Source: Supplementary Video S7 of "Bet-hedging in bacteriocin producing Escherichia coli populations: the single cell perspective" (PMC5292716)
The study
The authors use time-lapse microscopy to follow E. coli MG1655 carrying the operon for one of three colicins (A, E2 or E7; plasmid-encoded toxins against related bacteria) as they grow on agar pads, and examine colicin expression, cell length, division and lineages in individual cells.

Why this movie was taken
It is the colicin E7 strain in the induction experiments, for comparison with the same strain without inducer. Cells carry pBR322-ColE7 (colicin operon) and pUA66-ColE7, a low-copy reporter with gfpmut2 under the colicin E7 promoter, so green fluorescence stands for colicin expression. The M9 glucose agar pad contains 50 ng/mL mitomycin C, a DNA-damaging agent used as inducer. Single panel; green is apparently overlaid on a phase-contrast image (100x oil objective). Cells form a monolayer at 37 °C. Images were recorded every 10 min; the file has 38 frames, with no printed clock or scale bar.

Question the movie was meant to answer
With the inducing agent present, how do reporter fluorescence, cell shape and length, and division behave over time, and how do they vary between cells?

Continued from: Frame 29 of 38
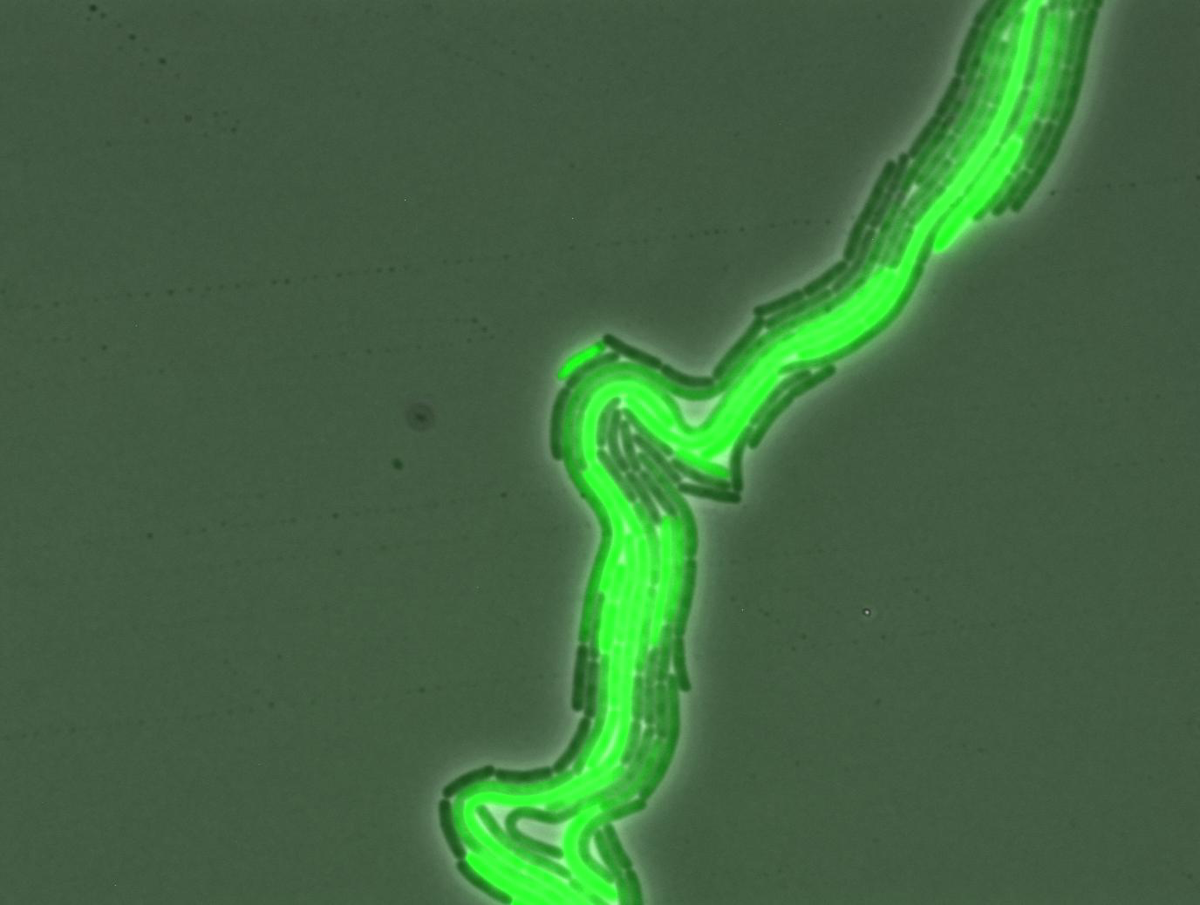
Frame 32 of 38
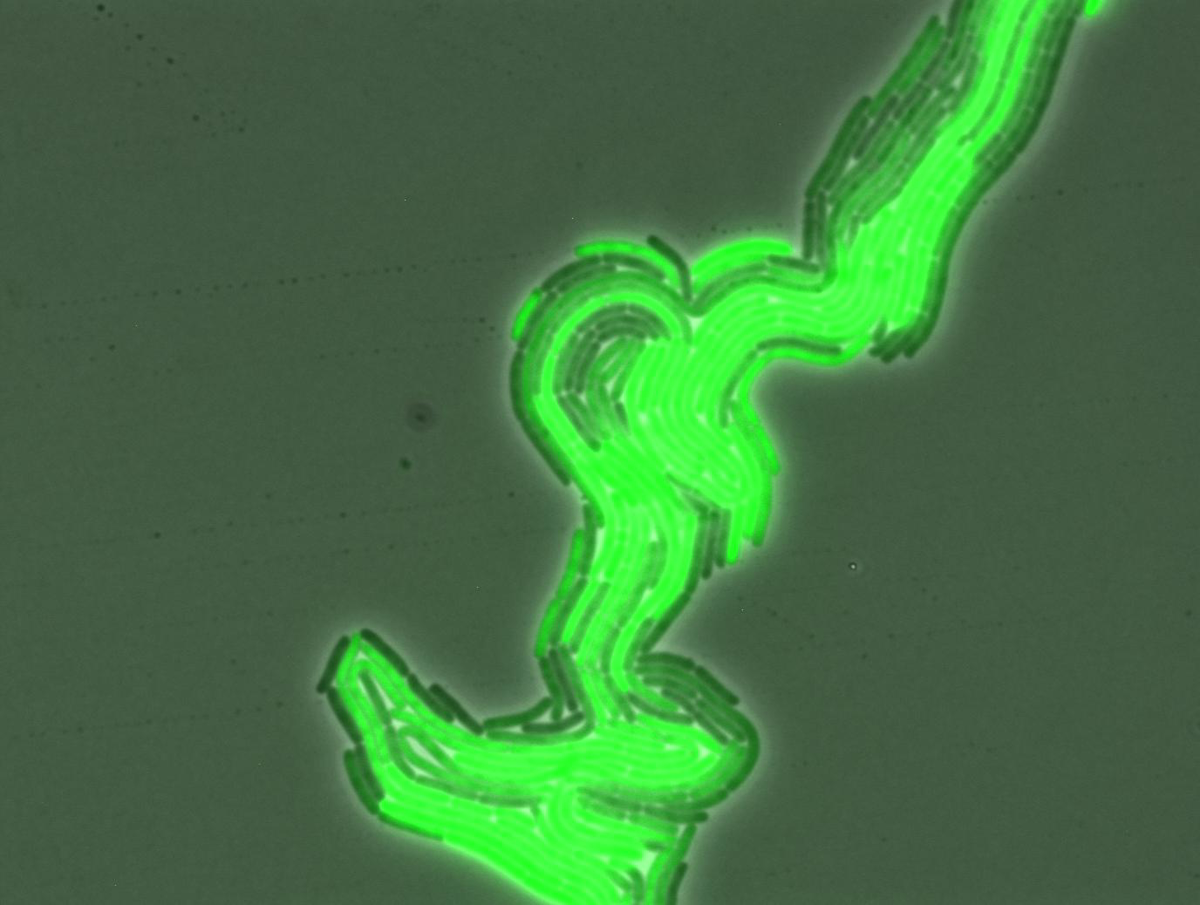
A second wave of SOS induction is reaching the dim, dividing lineages, so their escape looks temporary. Between 290 and 310 minutes, rods on the outer edge of the old bend go from dim to near saturation, and others on both flanks brighten, while adjacent cells stay dark. That patchiness argues against a display change and suggests each cell crosses its own damage threshold as mitomycin C keeps acting. In colicin E2 producers, low mitomycin C likewise switched cells on one by one over some five hours until nearly all had responded (PMC4353708). Some neighbouring rods brighten together, perhaps as sisters sharing recent damage. Starvation can also stimulate colicin promoters in other work, but brightening at the open edge makes crowding a less likely trigger. Newly bright rods range from about a normal length to roughly twice their dim neighbours at the crest of the bend, so a division block accompanies induction in some cells and not obviously in others.

Bright threads in the core keep extending. Compression folds both arms further, closing the hairpin at the old bend into stacked, curved files around a pocket of short, septate, dim cells. The arrested founder remains intact without growing, and its GFP starts to slip below its earlier level; without growth this is not dilution, so bleaching, leakage or focus must contribute. No lysis is visible.

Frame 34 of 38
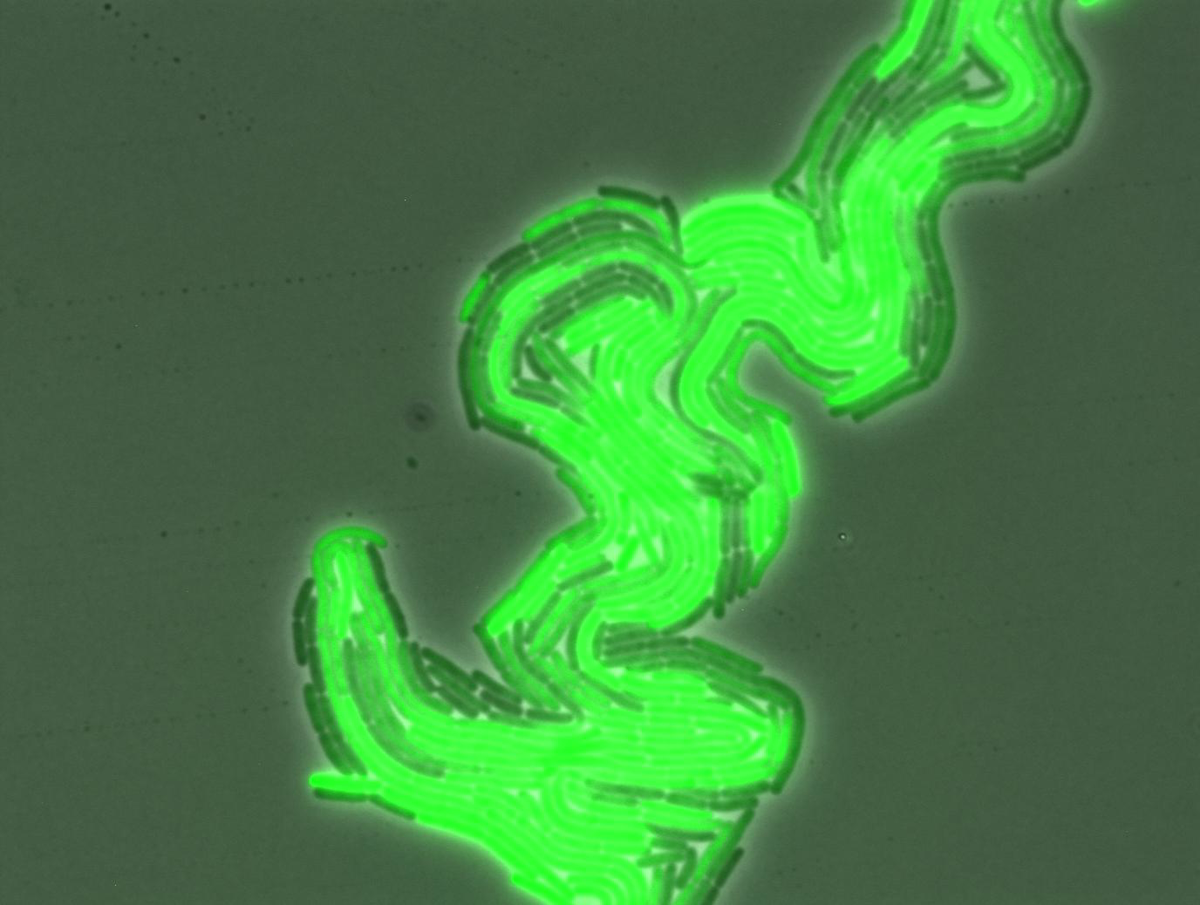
Growth under confinement is now folding the colony tightly and starting to push cells out of the monolayer. Between 310 and 330 minutes, the straight part of the upper arm buckles into a sharp double fold, the neck below the old bend collapses sideways, and a cell-free split opens between bright files in the core. Long cells held side by side by their neighbours probably cannot slide apart quickly enough, so continued wall insertion loads them until they bend. Dim, septate rods are carried along. Near the lower flank, where files meet head-on, one small dim group is forced crosswise and, from about 320 minutes, shows short, nearly end-on profiles that overlap others, so some cells are probably tilting or riding over. Mechanical forces have been linked to such escape from a single layer in E. coli microcolonies (PMC4208374).

The second wave of induction continues unevenly. At the crest beside the old bend, a few bright rods become a thick bright stack, and the dim file beneath them is largely bright by 330 minutes. But some outer-edge rods I described as near saturation now look weaker, so their induction may be transient, with growth diluting GFP; a focus change is also possible. Other dim files persist with visible septa, and no lysis is visible.

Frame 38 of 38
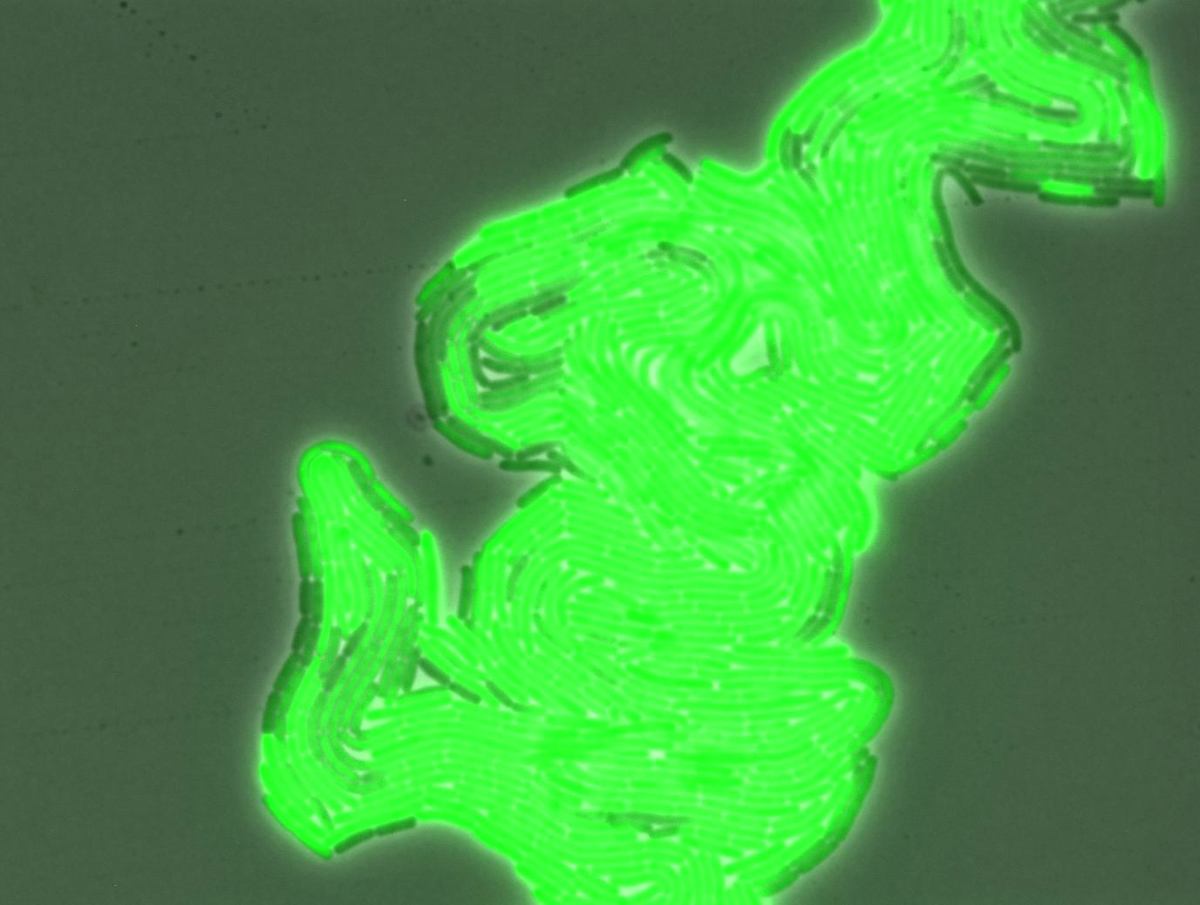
Colicin-promoter activity has now spread to most of the colony. Between 330 and 370 minutes, dim files in the neck and lower arm, then in the pocket of the old bend, turn bright, mostly from 350 minutes on; the share of cell area at display saturation rises from about 40 to about 70 percent. The outermost cells stay mostly dim, but the increase is similar at most depths further in, and the inner-bright pattern already existed at 310 minutes, so this wave is not specifically a response of the interior. The crest of the old bend brightens too. The same strain without drug stays largely dim even when far more crowded, so crowding alone is a poor explanation and continued mitomycin C damage a better one. Nutrient depletion may still add, and scattered glow lifts enclosed dim cells.

Growth continues as folding presses the arms together, closing the hairpin gap by about 350 minutes around a small cell-free pocket. In the last two frames several core files override their neighbours and appear as dark overlapping bands in phase contrast, so the sheet is becoming locally two-layered, which also adds their fluorescence. Septa cross many bright files in the core, so high promoter activity does not always block division. The arrested founder is still phase-dark at the rim. No lysis is visible, although overlap could hide it, so colicin release remains unshown.

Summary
Mitomycin C crosslinks DNA. In related work the damage activates RecA, LexA cleaves itself, and both the colicin operon and SulA, an FtsZ inhibitor, are derepressed. Here only promoter activity (GFP) and cell shape are visible.

Two probable sisters, already GFP-positive at 0 min, brightened from about 20 min. One then barely grew for the whole movie. The other doubled in length by about 80 min, divided by about 100 min and gave rise to the rest of the colony. Its descendants diverged: some diluted their GFP while dividing, others stayed bright, and by 170–190 min a dim rod had switched back on and grown unbroken to about three cell lengths before septa reappeared in that core. From 230 to 280 min bright files extended through both arms, some as undivided threads and many as chains of dividing cells, and growth under compression buckled the colony. More dim lineages brightened from about 230 min and especially at 290–310 min, and most of the colony was bright by 350–370 min, leaving dim cells mainly at the rim, as files began to override one another. No lysis was seen, so this movie shows promoter activity and not toxin release.

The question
Largely answered for one colony. Reporter activity rises early (frames 3–6), becomes strongly heterogeneous (frames 12–24), then spreads to most cells (frames 32–38), with some outer rods possibly fading again (frame 34). Growth is not slowed: area doubles in about 28 min between frames 13 and 24, close to the same strain without drug. Division continues throughout. Phase contrast, which the reporter's saturation does not hide, shows septa in dim files and also across much of the bright lower arm (frames 24–38), while the upper arm's bright thread has none over more than three dim-cell lengths (frame 28). High promoter activity and filamentation therefore overlap only partly. The uninduced companion movie, although its display gain may differ, stays mostly dim with a few bright files even when much more crowded, so the widespread activity here is most simply due to mitomycin C. Saturation prevents ranking of bright cells, late crowding hides lineages, and one microcolony per condition gives no rates.

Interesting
1. One founder arrests and its sister founds the colony (frames 1–38). The arrested founder stays close to its original length and phase-dark for about six hours, with GFP slipping only after about 300 min. It may be arrested by damage, or dead but unlysed. Confident about the arrest, unsure of viability. Test: propidium iodide, photobleaching to detect new GFP synthesis, and drug washout to test regrowth.

2. Bright and dim states can persist along files yet also reverse within 10–20 min: in the lower pair the dim rod rose by about 70 percent as its bright neighbour faded (frames 18–20). Damage and repair timing are a likely cause; plasmid copy number may add, while plasmid loss cannot explain cells that rebrighten. Confident of the switch, unsure of the cause. Test: unsaturated lineage tracking with a constitutive second colour on the reporter plasmid and a chromosomal SOS reporter.

3. Most lineages eventually respond, but hours apart (frames 18–38). Low mitomycin C gave similarly spread timing in colicin E2 producers (PMC4353708). The last wave rises at all depths inside the rim, so crowding is at most an addition. Moderate confidence. Test: microfluidic growth with constant medium and drug, and recA or non-cleavable lexA mutants.

